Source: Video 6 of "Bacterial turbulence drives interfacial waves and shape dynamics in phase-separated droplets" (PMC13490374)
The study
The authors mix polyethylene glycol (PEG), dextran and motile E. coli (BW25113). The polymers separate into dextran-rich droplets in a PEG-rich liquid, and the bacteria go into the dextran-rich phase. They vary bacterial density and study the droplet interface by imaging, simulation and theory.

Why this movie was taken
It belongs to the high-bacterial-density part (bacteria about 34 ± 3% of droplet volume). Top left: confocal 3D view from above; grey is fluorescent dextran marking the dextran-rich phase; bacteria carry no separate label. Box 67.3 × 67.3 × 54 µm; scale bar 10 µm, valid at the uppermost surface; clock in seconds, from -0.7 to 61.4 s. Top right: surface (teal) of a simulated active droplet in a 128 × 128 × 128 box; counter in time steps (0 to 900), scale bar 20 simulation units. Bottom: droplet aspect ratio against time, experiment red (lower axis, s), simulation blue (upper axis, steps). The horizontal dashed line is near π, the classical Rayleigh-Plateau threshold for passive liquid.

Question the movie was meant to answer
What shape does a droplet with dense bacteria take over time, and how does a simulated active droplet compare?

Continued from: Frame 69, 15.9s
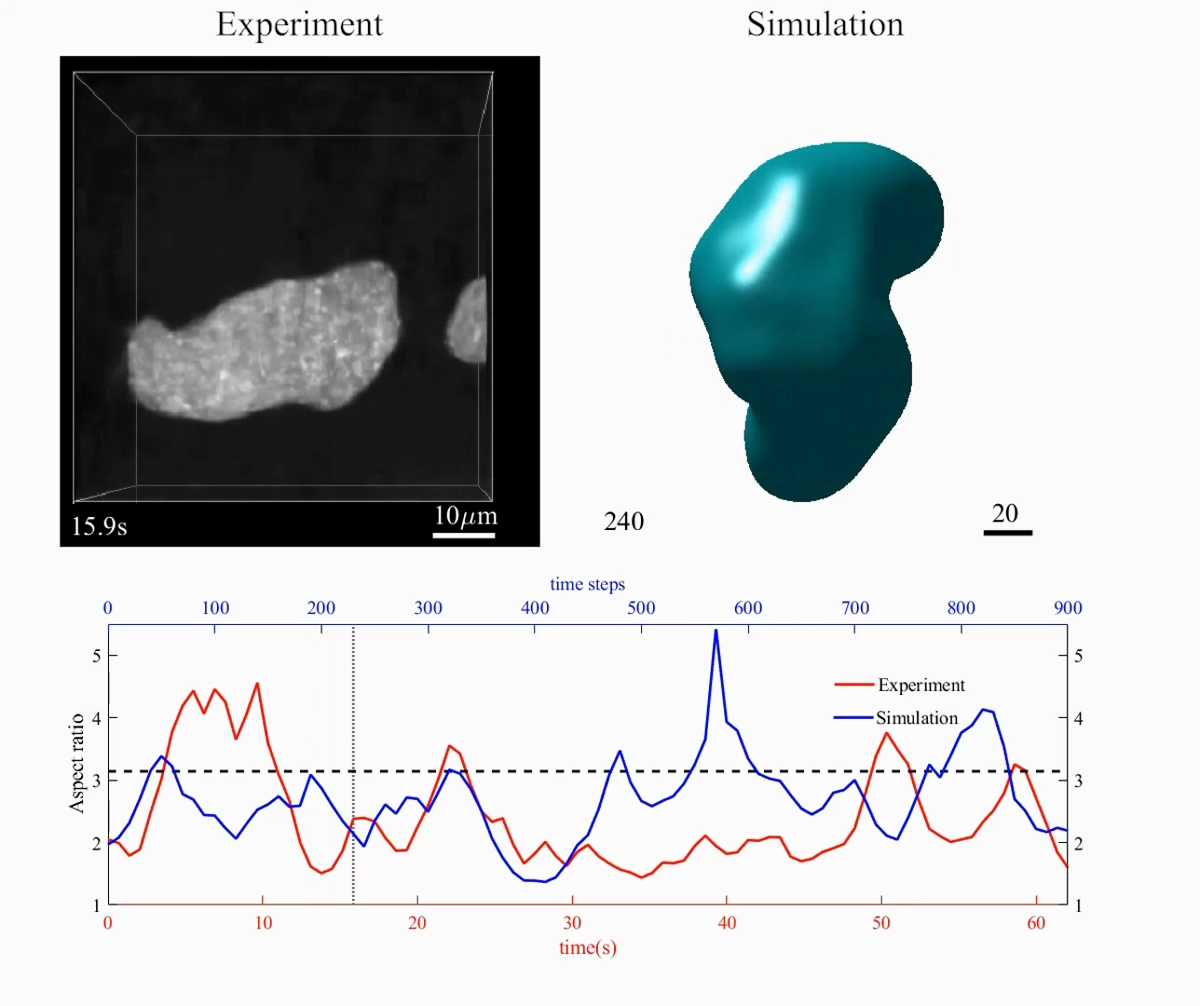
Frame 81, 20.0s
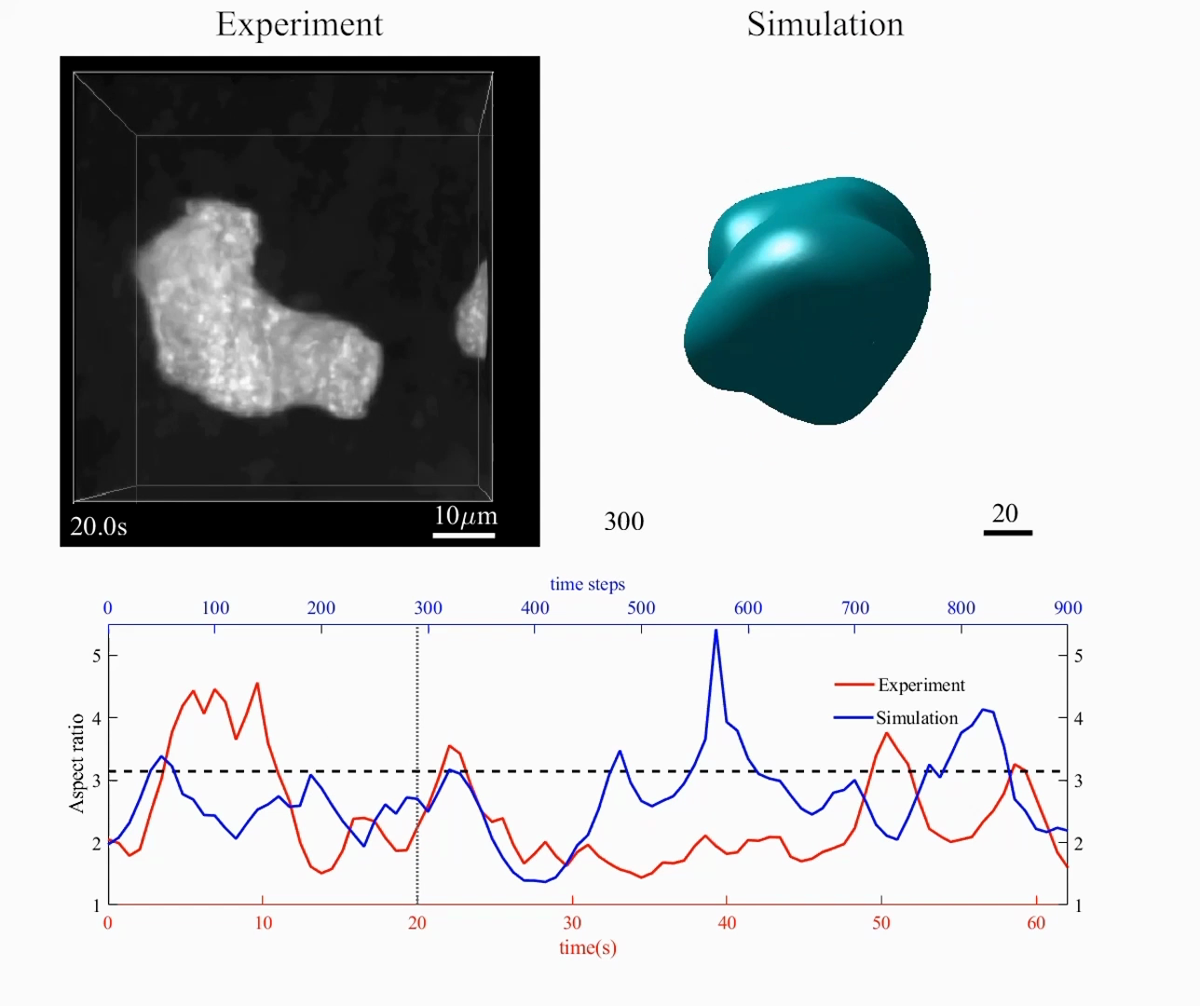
The lengthwise stretch gives way to sideways outgrowth, converting the bar into a bent, two-armed body, probably because the bacteria redirect their pushing. From 15.9 to 17.9 s one end retracts by about 6 µm while the middle of the upper flank, which sank inward during the earlier stretch, bulges out. That bulge becomes an arm about 10 µm wide, advancing about 10 µm between 17.2 and 19.3 s, or nearly 5 µm/s. By 20.0 s a deep concavity separates it from the opposite arm. Tension might explain the retraction, but not the new arm or the concavity. Probably cell alignment buckled or reoriented, turning the jets toward the flank, although neither cells nor flow are imaged here.

The aspect ratio dips from 2.4 to 1.9, then recovers to about 2.3 as the arms extend, staying below π. The neighbour sharpens again.

The simulated droplet fills its notch, pushes out a leg, then looks compact from this angle although its ratio rises from about 2 to 2.7 and ends near 2.5, so some of its length probably lies along the viewing direction.

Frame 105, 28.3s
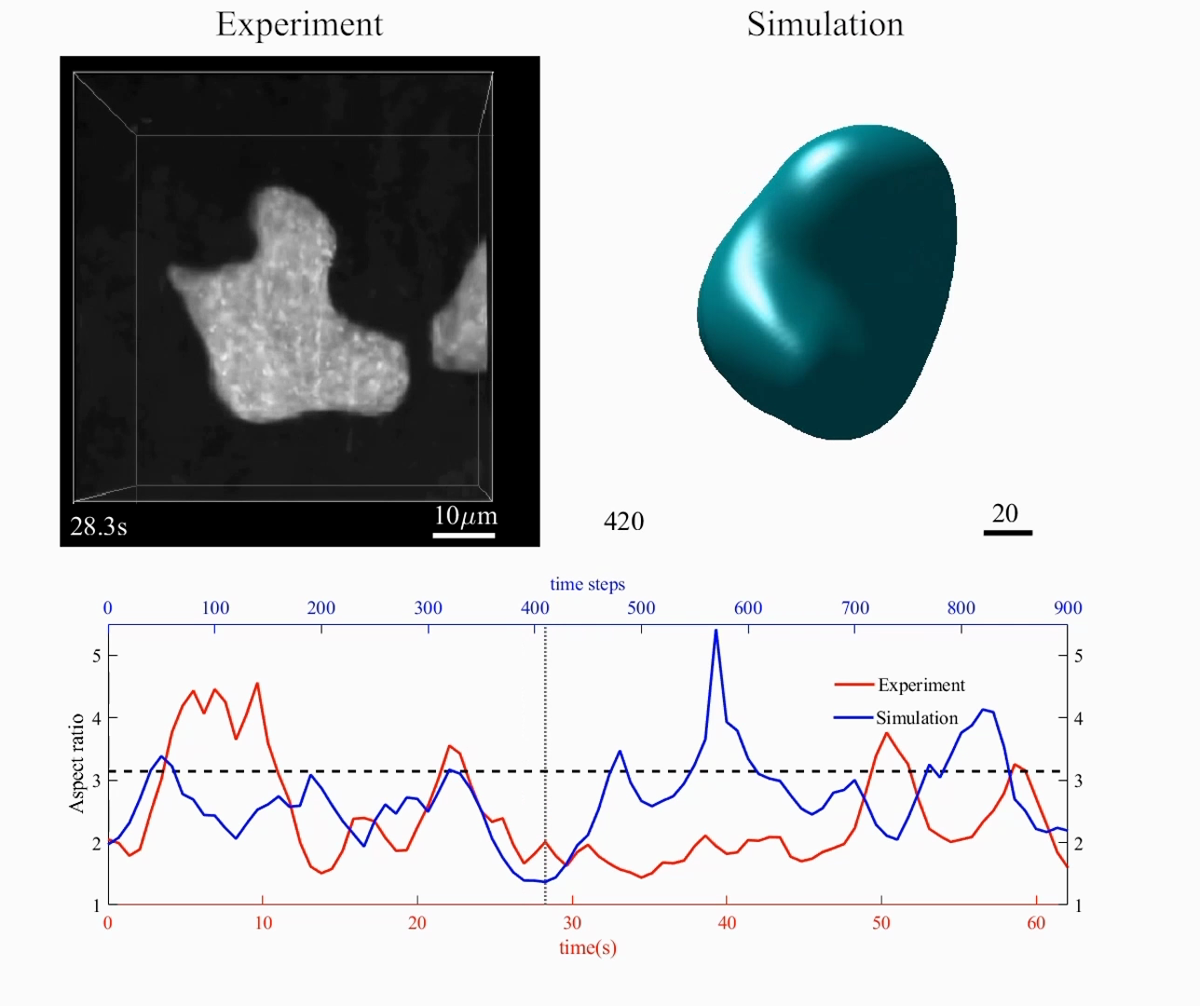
The droplet goes through another cycle of stretching, buckling and branching without breaking, probably driven by its bacteria. By 20.7 s the two arms have swung into line, forming a nearly straight column about 60 µm long in this view. Its span grows by about 14 µm in a single 0.7 s interval, or some 20 µm/s between the ends. Unbending accounts for part of that gain, but cells probably also pushed outward along the axis. By 22.1 s the column has kinked into a zigzag, again consistent with bending of aligned pushers, and it then shortens and thickens. The images at 20.7 and 21.4 s look identical, as do those at 22.1 and 22.8 s, so neither shape was necessarily held. From 25.5 to 26.9 s the upper flank grows an arm at nearly 5 µm/s, the same pace as the earlier sideways arm, and by 28.3 s the droplet is three-armed with deep concavities. A small spike at one end disappears within 1.4 s.

The aspect ratio peaks near 3.5 but stays above π only about 2 s, so it says little about stabilisation, then falls to about 2, because branching is not elongation. The simulated droplet also peaks, just near π, but then compacts to about 1.4, becoming smoother than the real one.

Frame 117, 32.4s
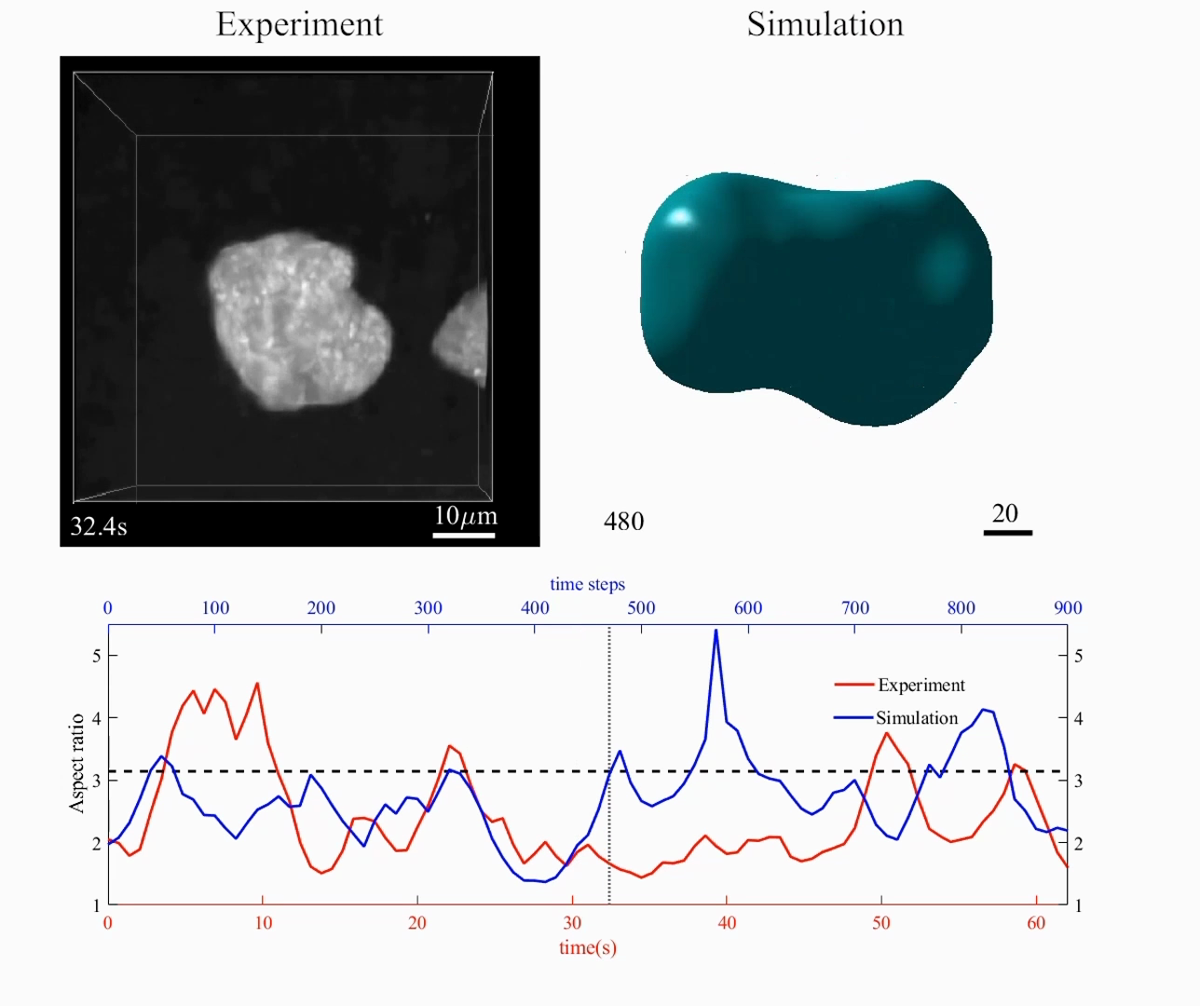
The bacteria let the three-armed droplet collapse into a compact body, but do not let it come to rest. The pointed arm narrows to a spike by 29.0 s and is absorbed by 29.7 s, a retraction of roughly 6-8 µm. Tension probably reels it in once cells there stop pushing, since thin, curved tips feel the strongest capillary pull, although inward swimming could help. The remaining upper lobe shrinks more slowly, and its waist fills by 31.7 s. Within the next 0.7 s, a notch a few µm deep opens beside a bulging lobe. Tension would not open a new concavity in a rounding body, so active flow is probably already driving the next deformation.

The aspect ratio ends near 1.65 after brief swings, well below π. The simulated droplet extends instead, its ratio rising from about 1.4 to 3.1 as a shallow waist forms. Its outline looks only about 1.4 times longer than wide, so it is probably thin or elongated along the viewing direction.

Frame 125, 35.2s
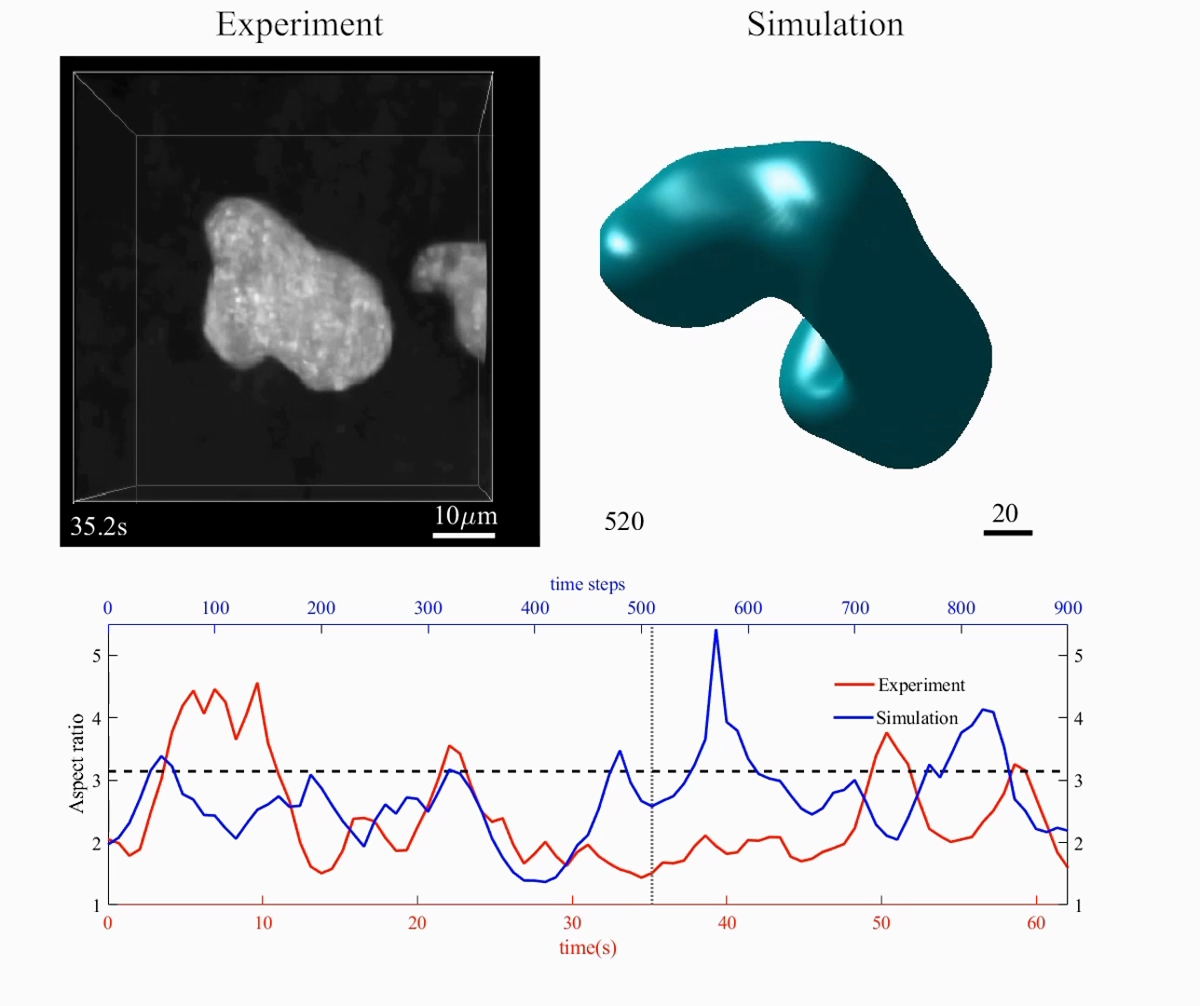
The bacteria round the droplet up only briefly before driving out new lobes. The notch I read as the start of the next deformation fills by 33.1 s, so that flow did not persist. From the compact state that follows, one corner advances, reaching about 5-6 µm beyond its 32.4 s position by 34.5 s, while a smaller lobe and two concavities form. Tension would not create these, so bacteria probably redirected their outflow between flanks, although their alignment remains unseen. A blunt knob with a notch below it indents the opposite flank at 33.8 s and is smoothed away within 0.7 s. The neighbour also throws out a hook within one interval. Both droplets look identical at 34.5 and 35.2 s, possibly a repeated image, so this need not be a pause.

The aspect ratio falls to about 1.45, its lowest yet, then begins rising: it misses lobes that do not elongate the body.

The simulated droplet peaks near 3.5, then bends into an arch, its ratio falling to about 2.6. A lobe emerging behind it supports hidden depth.

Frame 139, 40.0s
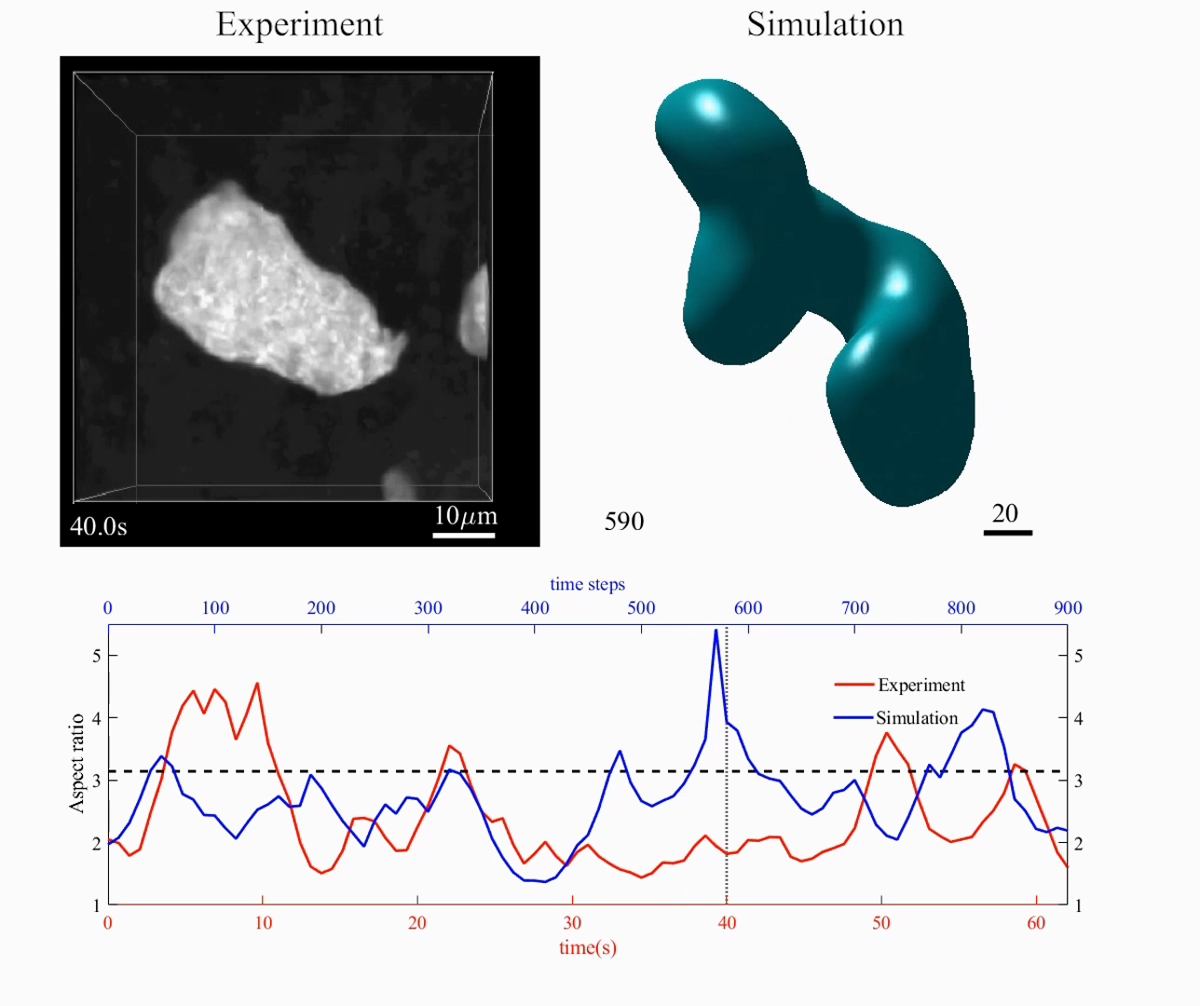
The bacteria replace one outgrowth with another, keeping the droplet lobed but only moderately elongated. The notch fills by 35.9 s, leaving a smooth teardrop, but a knob about 10 µm wide then forms at its narrow end and a waist deepens behind it by 37.2 s. Tension would not carve that waist, so a local outflow probably drove it. The knob then merges back into the body, while the opposite end extends into a corner by 39.3 s and a small hooked tip by 40.0 s, leaving a wedge about 42 µm long. Cells probably shift their pushing between ends faster than they build one long column: the aspect ratio peaks at only about 2.1 and ends near 1.8. The neighbour's hook vanishes within 0.7 s, so fine features again fade quickly.

The simulated droplet curls its hidden lobe into a hook, closes the gap, then reopens into a branched body. Its ratio spikes briefly to about 5.4 and falls to 3.9 without visible splitting; branching may exaggerate that spike.

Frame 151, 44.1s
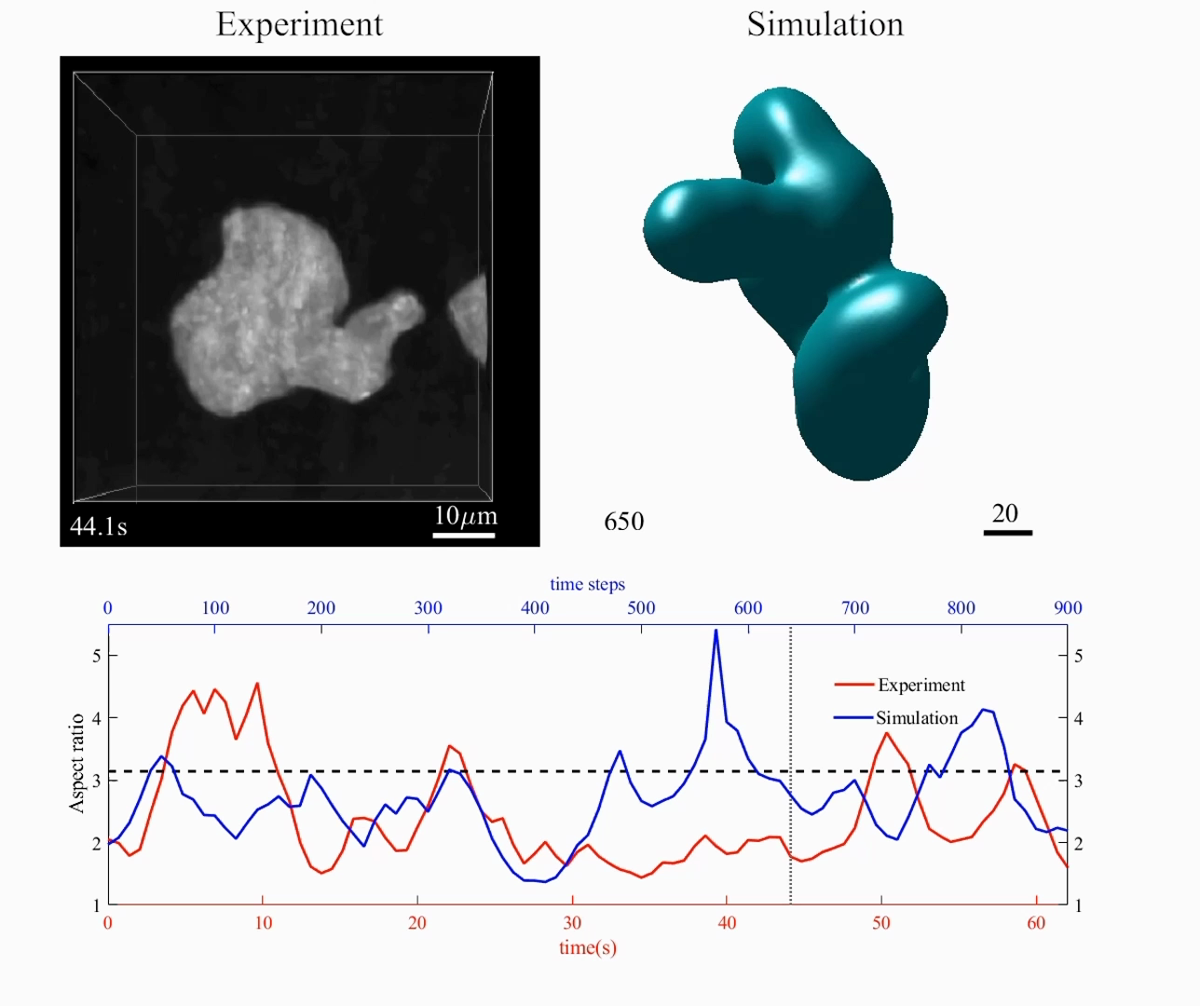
The bacteria bend the wedge into a curled, hooked body, another buckling rather than a stretch. By 41.4 s the upper flank caves in while the narrow end turns up into a blunt arm. That arm then grows a rising tip, and by 43.4 s a deep cleft separates it from the main body. Tension would flatten this concavity, so aligned cells in the arm probably bent their outflow sideways, though no orientation is resolved. By 44.1 s the cleft narrows as the arm kinks into a swollen base and a thin tip ending in a knob about 5 µm wide, while a second concavity opens on the far side of the body. Two image pairs (40.0/40.7 and 42.1/42.8 s) look identical, so those apparent pauses may not be real.

The aspect ratio rises only to about 2.1, then falls to about 1.75, because curling folds length back on itself. The simulated droplet likewise swings one arm around, absorbs a leg and sprouts new lobes, its ratio falling from 3.9 to about 2.7 without visibly splitting.

